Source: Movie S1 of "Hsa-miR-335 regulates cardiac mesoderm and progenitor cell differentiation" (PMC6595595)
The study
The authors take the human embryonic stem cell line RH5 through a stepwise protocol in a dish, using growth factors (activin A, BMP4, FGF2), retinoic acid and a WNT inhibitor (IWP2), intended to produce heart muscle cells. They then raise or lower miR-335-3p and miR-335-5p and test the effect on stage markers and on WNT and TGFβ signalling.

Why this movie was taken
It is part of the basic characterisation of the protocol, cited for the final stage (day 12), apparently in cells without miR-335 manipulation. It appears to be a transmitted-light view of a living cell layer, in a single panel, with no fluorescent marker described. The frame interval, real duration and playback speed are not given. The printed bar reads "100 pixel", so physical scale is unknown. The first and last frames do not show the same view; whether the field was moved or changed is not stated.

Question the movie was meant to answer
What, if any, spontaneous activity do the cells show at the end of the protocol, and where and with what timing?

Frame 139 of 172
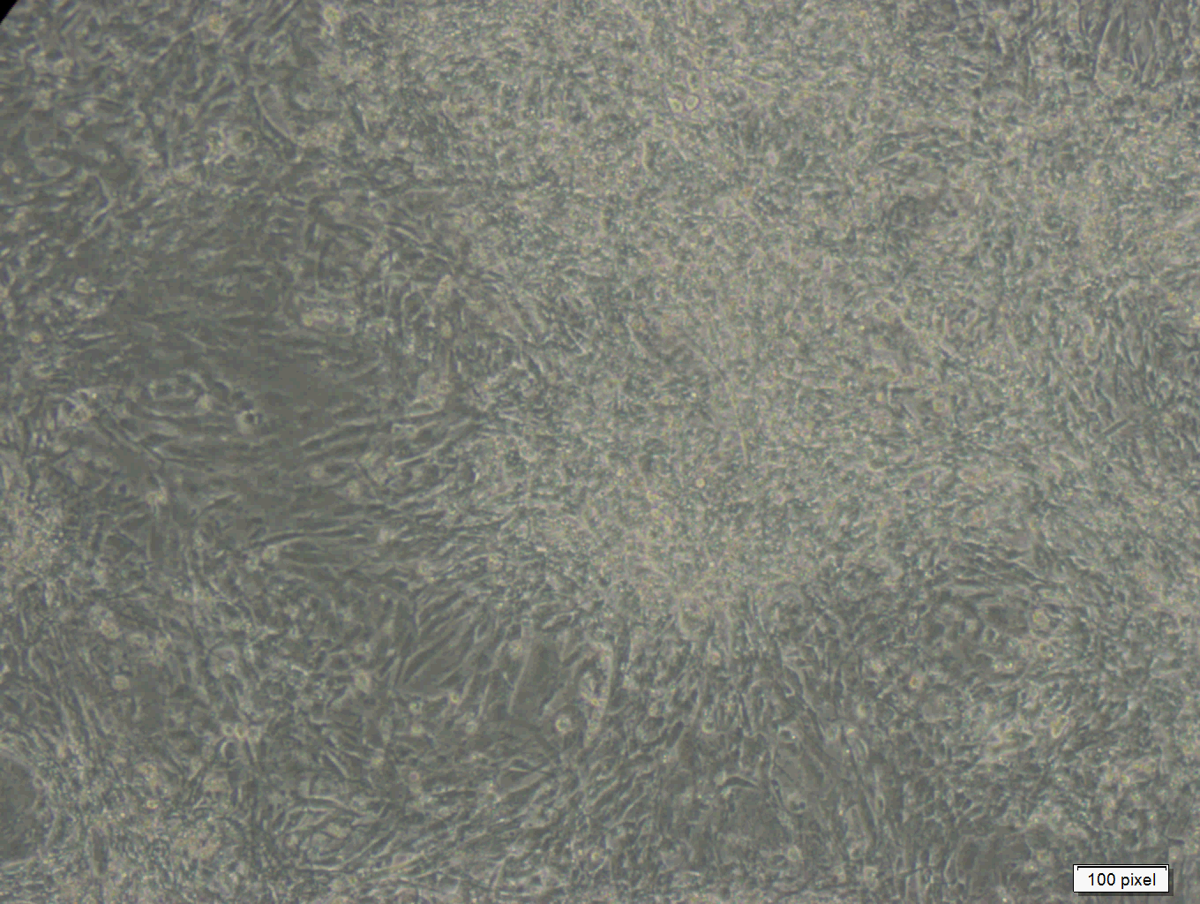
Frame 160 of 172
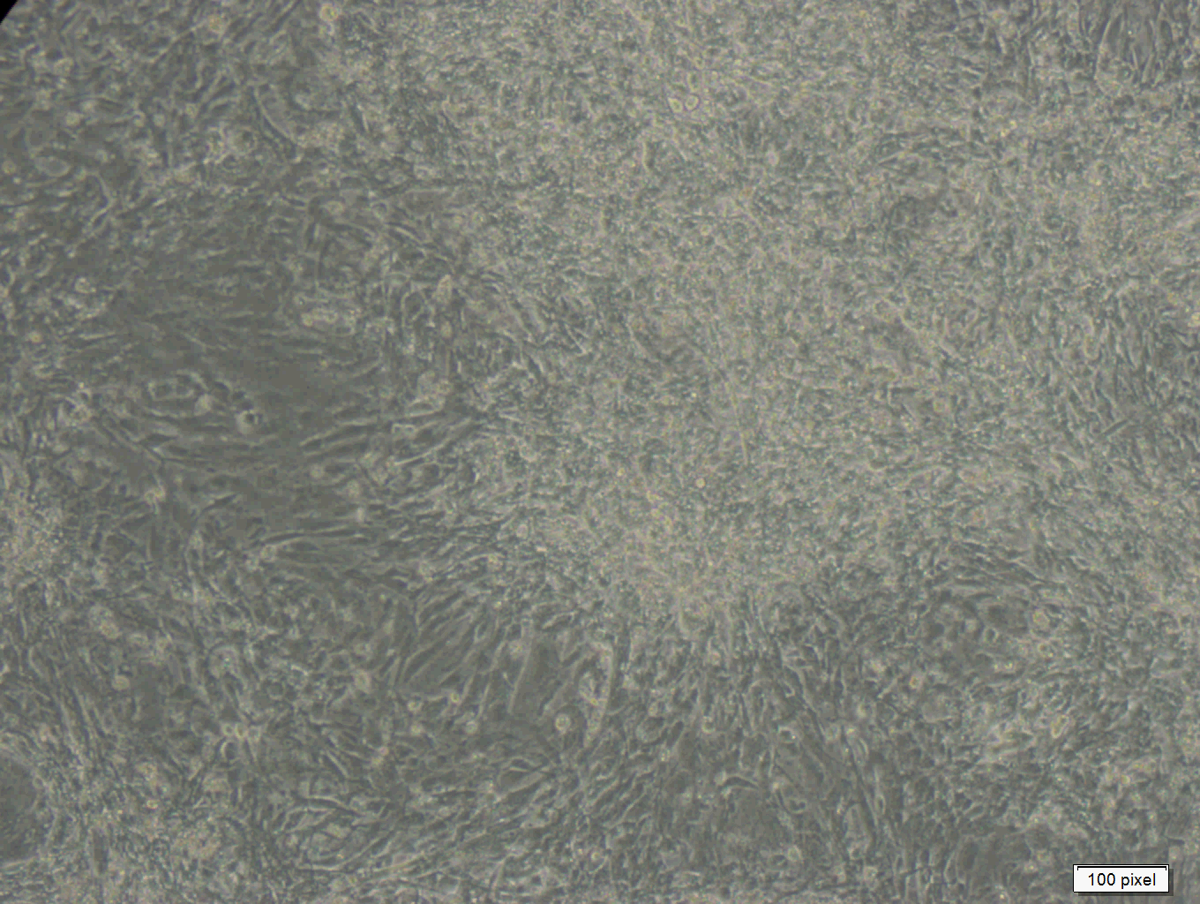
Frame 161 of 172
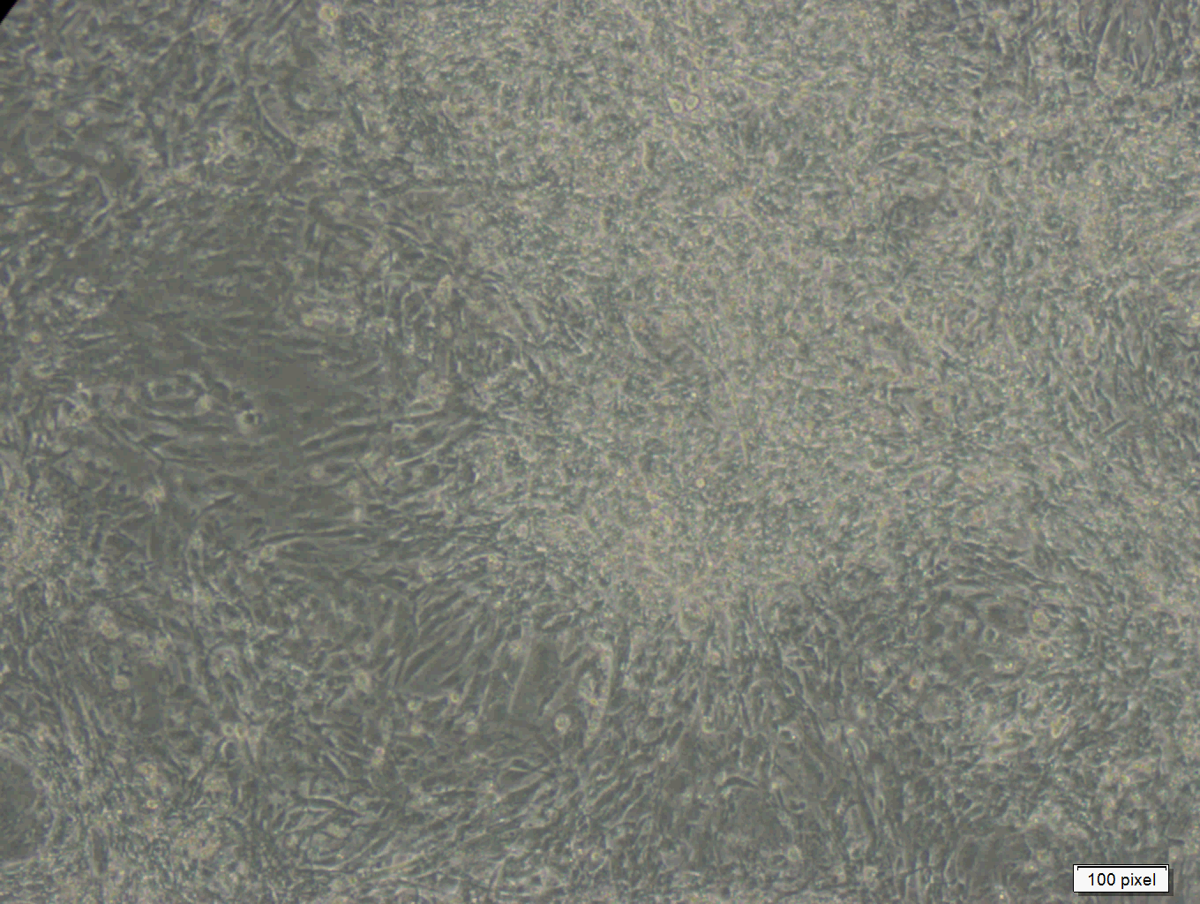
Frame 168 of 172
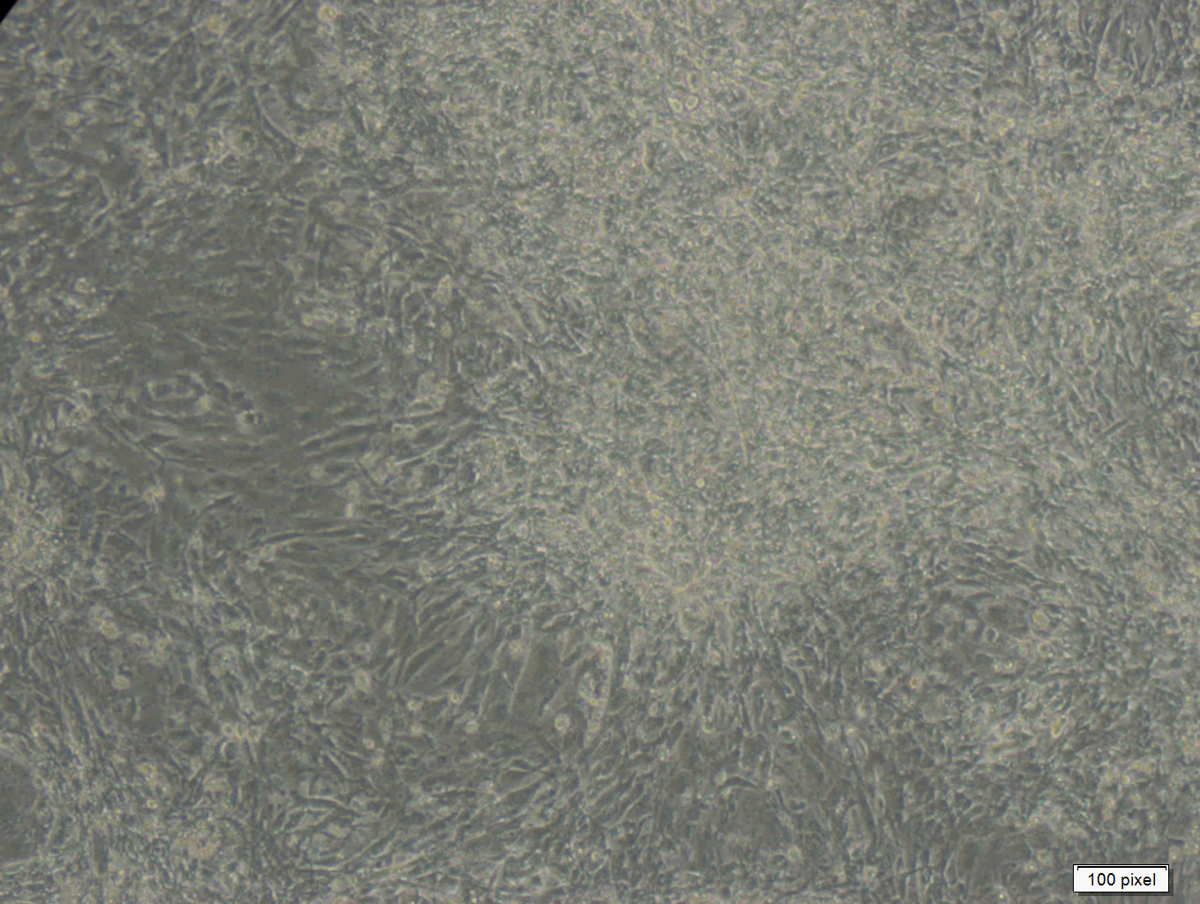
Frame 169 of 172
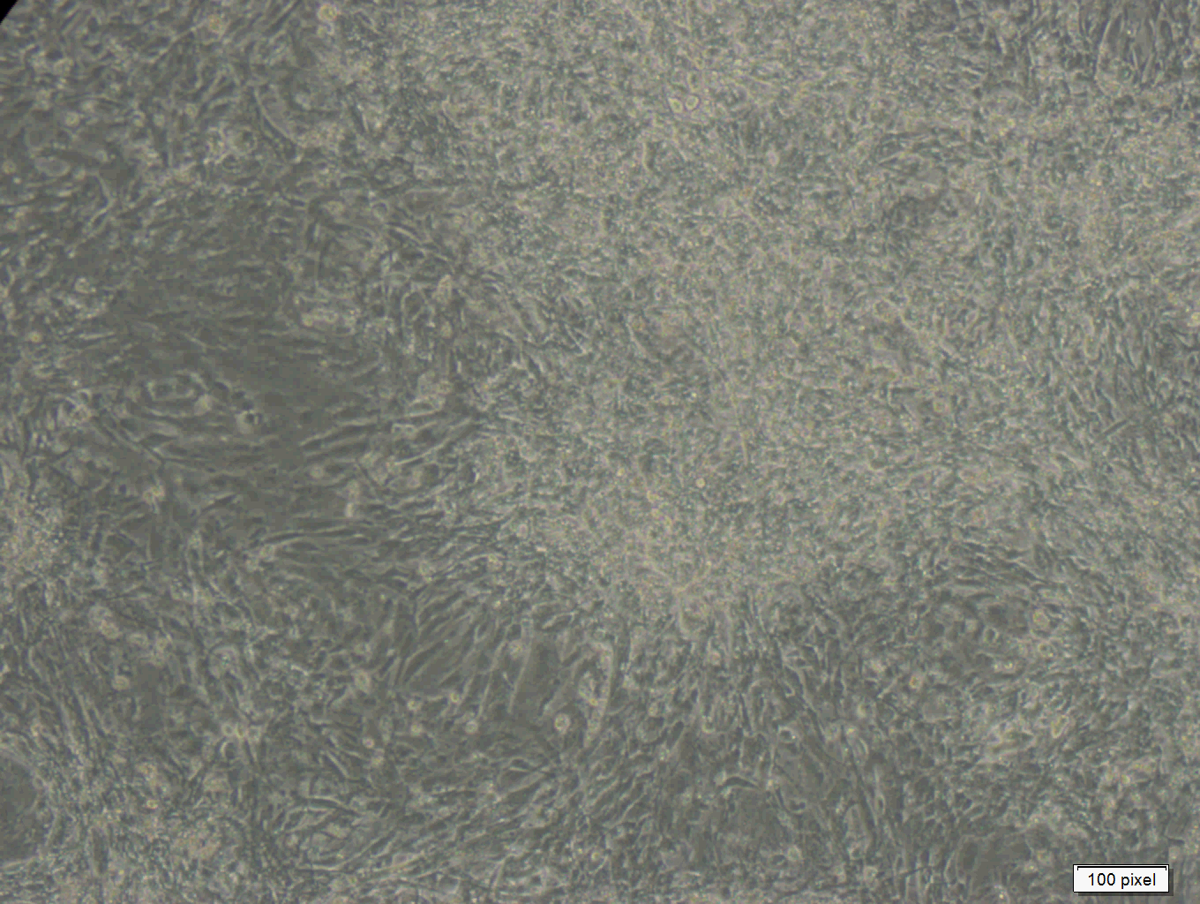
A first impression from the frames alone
A dense sheet contracts on every second beat of its neighbour. Seen: tissue at or beyond the far border pulls near frames 119, 131, 144, 157 and 169, but the sheet converges on its own two centres only near 119, 144 and 170. At 131 and 157 it is only drawn outward. Established: two-to-one conduction arises when a region is still refractory, weakly coupled, or an electrical load too large for its input. Inference: this is spontaneous two-to-one block within one differentiated dish. Two alternatives remain. A separate pacemaker could run near half the rate, or the sheet could be excited every time with a calcium release too weak to shorten it on alternate beats (extreme contractile alternans). Only three sheet beats and two missed beats are available.

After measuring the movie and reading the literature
Heart-cell sheet beats once per two neighbour beats
In one dish of heart cells grown from human embryonic stem cells, one patch contracted on three of five beats of the tissue beside it, every second one, and did not contract on the two between; why is not settled.

Cause is untested here: there is no voltage, calcium, pacing or long recording, and one timing test went partly against strict 2:1 locking. The motion itself is clear.

In the last field (frames 118-172) of a day-12 human ES-cell heart layer, tissue at the right edge contracts five times, about every 12.6 frames. A dense sheet beside it contracts on three of those five, every second one. The edge focus is inside the frame and shortens by 0.97 and 0.80% at frames 131 and 157, against quiet variation of 0.06%. The sheet's lower centre shortens by 6.5-6.7% on its three beats and only goes on relaxing at 131 and 157. Added synthetic contractions were recovered in proportion, so a real one above 1-2% would have shown at both missed beats. Drift and codec refresh do not explain it. The two earlier fields of the dish are the internal control: four of four beats each, equal in size, at 12.1-12.7 frames. So the pattern is in one of three fields.

A separate focus near (1130,175) skips the same two beats and fires before the sheet. On the two cleanly timed beats the order is this focus, edge node, lower centre, upper centre. That suggests input from the right. But the focus fires slightly before the node, so the true source is off screen.

The sheet's twitch lasts 3.5-4.6 frames, like tissue that follows every beat (3.0-4.9), and it is nearly relaxed when a beat is missed. I infer that a weak or overloaded link is likelier than slow recovery of the sheet. I put two-to-one propagation or entrainment at about 57%.

Against it, the sheet's interval was 25.35-25.45 frames while node and focus kept 25.1, so its delay grew by about 0.3 frame in one cycle; another fitting method gave less. This could be Wenckebach-like delay, or a separate pacemaker running near half the rate and drifting (about 32%). Complete contractile alternans gets 8%: published human alternans keeps a weak beat.

The paper says only that the cells beat spontaneously; all six figures and the supplement give no timing. The nearest paper opened shows 2:1 block in patterned human iPSC heart cells under fast pacing (PMC6610482); integer entrainment of grafts is also known (PMC12477673). What is left as new is one unpaced example in an ordinary culture: a well-measured case of a known kind.

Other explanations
(a) Separate slow pacemaker near half the rate, about 32%. For: sheet intervals 25.35-25.45 against 25.08 in the node, so the sheet may be drifting out of phase; three cycles cannot tell a near 2:1 coincidence from locking. Against: it needs a rate within about 1.5% of half and a starting phase within 1 of 12.5 frames; the outlying spot leads the sheet and itself keeps the 2:1 interval, so a slow pacemaker would have to lie near the spot or off screen, not in the sheet.
(b) Excitation on every beat with complete contractile alternans, about 8%. For: no voltage record. Against: silence at both sheet centres and the separate focus, 2 of 2 beats; published human iPSC-CM alternans keeps a weak beat (small/large ratio 0.71 in spontaneously beating sheets, PMC11666346); 0 of 2 neighbouring fields alternates at the same rate.
(c) Passive motion or codec refresh at 131 and 157, under 2%: local converging strain of 0.97 and 0.80% against quiet SD 0.06, 8-frame codec cycle.
(d) The 131/157 events come from a source different from the one at 119/144/169, about 2%: same focus, near-even spacing.

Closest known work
Nearest: PMC6610482 (opened at passages): atrial-like hiPSC-CM on a fabricated narrow-to-wide pattern show 2:1 conduction block by optical mapping. Same: 2:1 block in human stem-cell-derived myocytes in a sheet. Differs: high-rate pacing (block appears at about 6-7 Hz) and imposed geometry; its example spontaneous rhythm conducted. Left as new: an unpaced alternate-beat region in an ordinary differentiated hESC layer (1 field, 3 of 5 beats).
PMC12477673 (opened at passages): hiPSC-CM mini-EHT on rabbit heart, 2:1 to 4:1 entrainment, drifting delay when not entrained and one Wenckebach-like case. Same: slower human tissue at an integer ratio to a faster neighbour. Differs: graft, two species, calcium signal. It also warns that drifting delay marks lack of entrainment.
PMC11666346: isoproterenol-induced contractile alternans; weak beat persists.
PMC12900431: 2:1 locking by phase resetting.
PMC9299844: passive mechanical interaction on rigid substrate; explains drag, not missing beats.
PMC5644204, PMC5339708, PMC10949974: activation maps or ablation block; passages returned show no spontaneous 2:1 region.
10 searches covered titles and abstracts only; classical non-open papers on block in cultured myocytes were not checked.

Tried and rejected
Stitching field 2 to field 3: pan frames 111-113 blurred, no usable shift. Rate in beats per minute: frame interval not given. Timing of the first conducted beat: clipped at frame 118, so my earlier "three times of three" order is narrowed to two cleanly timed beats. Timing by template fits gave spot intervals of 25.2-25.3, nearer the sheet's, than half-rise timing (25.12), so the size of the delay growth depends on method. Codec refresh rejected. Hidden contraction rejected by injection.

